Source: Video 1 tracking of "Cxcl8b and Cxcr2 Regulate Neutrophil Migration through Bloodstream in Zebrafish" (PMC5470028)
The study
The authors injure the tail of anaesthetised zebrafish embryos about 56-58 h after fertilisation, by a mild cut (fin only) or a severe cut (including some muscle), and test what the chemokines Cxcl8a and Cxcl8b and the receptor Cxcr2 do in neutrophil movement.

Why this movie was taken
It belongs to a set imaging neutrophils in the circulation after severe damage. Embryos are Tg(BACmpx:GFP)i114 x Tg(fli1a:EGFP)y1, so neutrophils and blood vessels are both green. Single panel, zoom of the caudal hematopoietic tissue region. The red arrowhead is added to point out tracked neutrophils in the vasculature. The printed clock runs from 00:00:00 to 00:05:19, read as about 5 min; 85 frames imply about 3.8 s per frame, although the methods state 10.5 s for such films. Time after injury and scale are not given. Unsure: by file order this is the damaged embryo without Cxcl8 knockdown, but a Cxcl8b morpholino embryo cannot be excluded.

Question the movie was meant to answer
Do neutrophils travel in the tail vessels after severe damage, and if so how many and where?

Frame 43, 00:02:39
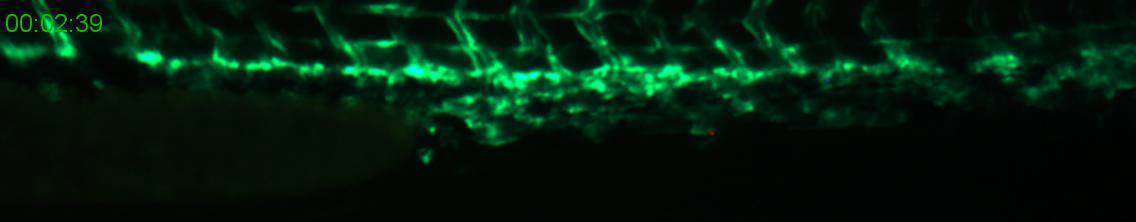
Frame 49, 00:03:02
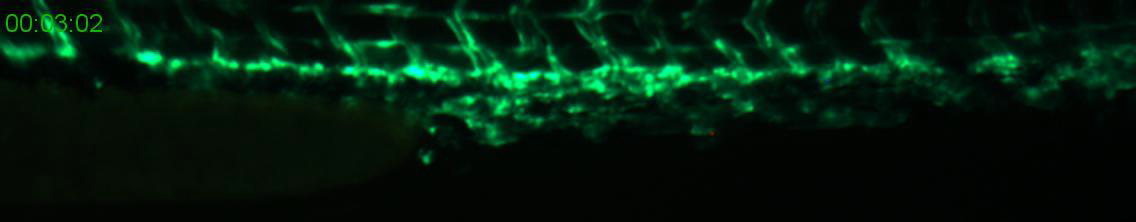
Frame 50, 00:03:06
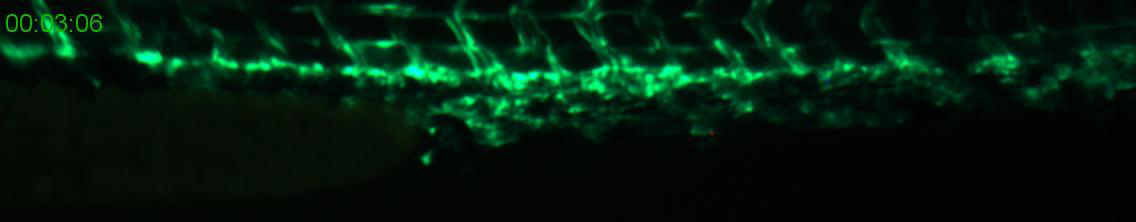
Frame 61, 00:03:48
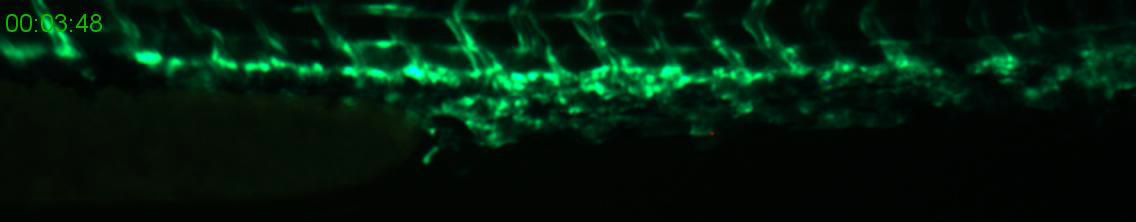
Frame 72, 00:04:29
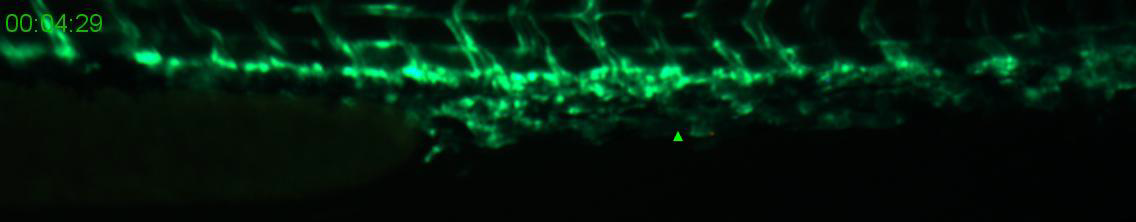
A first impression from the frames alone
An unmarked blood-borne body decelerates, stops and then creeps headward. A streak crosses almost one muscle segment in one frame step, slows, and is nearly stationary by 174 s, then creeps further headward. This looks like rolling followed by adhesion to venous endothelium, so damage-phase traffic may include capture as well as release. Identity is uncertain, and lodging in a narrow channel would look alike.

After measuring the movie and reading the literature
A glowing blood-borne cell brakes inside tail veins
In one wounded zebrafish a glowing cell carried headward in the tail veins brakes almost to a stop, but the film is cut just afterwards, so lasting attachment and later creeping are not shown, and the five similar pauses found in the same fish all ended within view.

The tests that would decide the cause cannot be run here: flow or red cells, a separate neutrophil label, an adhesion block, and an undamaged embryo are all missing. A lasting stop is also not shown, because the film is cut within seconds to tens of seconds of the braking.

What is seen is one braking event. A faint streak enters the tailward venous plexus in frame 44, becomes compact, and moves headward by about 54, 17, 7, 3 and 2 pixels up to frame 49. Drift is hundredths of a pixel. The place was empty beforehand and shows the largest rise in the tail during those frames. Rises as large occur at other sites in other windows, so the track, not the brightness, is the evidence.

The creep is unsafe. Joins lie at 6/7, 41/42, 49/50, 58/59 and 67/68, and frames 77-85 repeat 68-76. Film f5 supplies seven frames removed at the first join, and its clock gives 9 seconds per frame against the 3.8 printed here. The 49/50 join hides about 12 intervals by estimate. Across it the body vanishes from its place and signal appears ten pixels headward beside an older spot; within frames 50-58 movement is about one pixel. Same-cell continuity is inferred.

Firm capture is disfavoured by comparison. Of six pauses identified by eye in this embryo, five end in view; the sixth is this one, interrupted by the join. Four of the five were followed onward by at least a step and one merely faded. One is the authors' own yellow-arrowed neutrophil, which slows to 558-548 for five frames and leaves. Two of the five were already bright sites with gradual onset, so their arrival was not shown. The second embryo, f7, gives only a weak candidate. This is therefore a description of one embryo, not of damaged embryos generally.

Transient slowing is the best description. A slow channel and brief tethering fit equally; focus and a non-neutrophil cell remain possible.

The source paper counts passages; Figures 1, 2, 4 and 6 and the text passages read neither describe nor plot pauses. The nearest opened paper, PMC8453019, imaged the same vein after wounding and found more circulating neutrophils without CD18, so adhesion-dependent circulation is already known; only a descriptive track is added.

The useful by-product is a caution: the films are cut, partly repeated and mis-timed, and by inferred file order one embryo appears under both the control and Cxcl8b-knockdown labels. Original files should settle that.

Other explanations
Mechanism: (1) slow or narrow plexus channel, about 35%: predicts the same track; untested, red cells invisible. (2) Adhesive rolling or tethering, transient or firm, about 30% in all: fits smooth deceleration; untested. (3) Depth change or movement along the optical axis, about 10%: the body brightens in f45-49, so not excluded. The rest is undetermined.
Identity (separate question): neutrophil about 65%; another blood cell, such as a fli1a:EGFP-positive progenitor entering the caudal hematopoietic tissue, about 25%; both labels are green.
Artefact: splicing or compression is rejected for f44-49 but is the leading explanation for the 10 px displacement at 49/50 and the step at 58/59. A stationary endothelial nucleus is rejected at 884,76 but the older spot at 878,72 probably contributes to what was followed after f50.

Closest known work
Nearest: PMC8453019 (opened). It images neutrophils in the posterior caudal vein 6 h after tail fin cut for 5 min; CD18 knockout larvae have more circulating neutrophils and fewer at the wound, suggesting CD18-dependent recruitment from vessels. Same: wound, vein, organism, and the idea that adhesion changes circulating counts. Differs: 3 and 5 days old, counts per minute; the passages read show no individual braking track. What is left as new is one descriptive braking track at about 2.5 days, plus pauses with release in the same embryo.
PMC7491649 (opened by passages): mfn2-deficient neutrophils are trapped in zebrafish vessels and adhere poorly under flow in vitro; mutant, not this event.
PMC5054008 (opened by passages): simulated red cells around pillars of the caudal vein plexus; relevant to the channel rival.
PMC8302694 (not opened; abstract): progenitors expand in the caudal hematopoietic tissue; relevant to identity.

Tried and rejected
Drift as cause: too small. Body already present: excluded at 884,76, not excluded for the neighbouring spot at 878,72. Blood passing the stopped body in f50-58: nothing convincing and uninformative without labelled red cells. Exact length of the 49/50 cut: f42-76 do not match f5 (at most 0.07 apart from one 0.15-free noise level; matched frames 0.17-0.51), so it stays an estimate. Rise size as proof: fails, since other windows reach 16.8-48.8. f7 as replication: 392,75 rises only 41 to 50 and 388,76 26 to 35; 1030,97 and 1081,72 are one-frame blips. f9 to settle identity: no stop scored. f5 sites 579,79 and 884,80 were already bright (98 and 64) and rose gradually, so fast arrival was not shown for those two pauses.

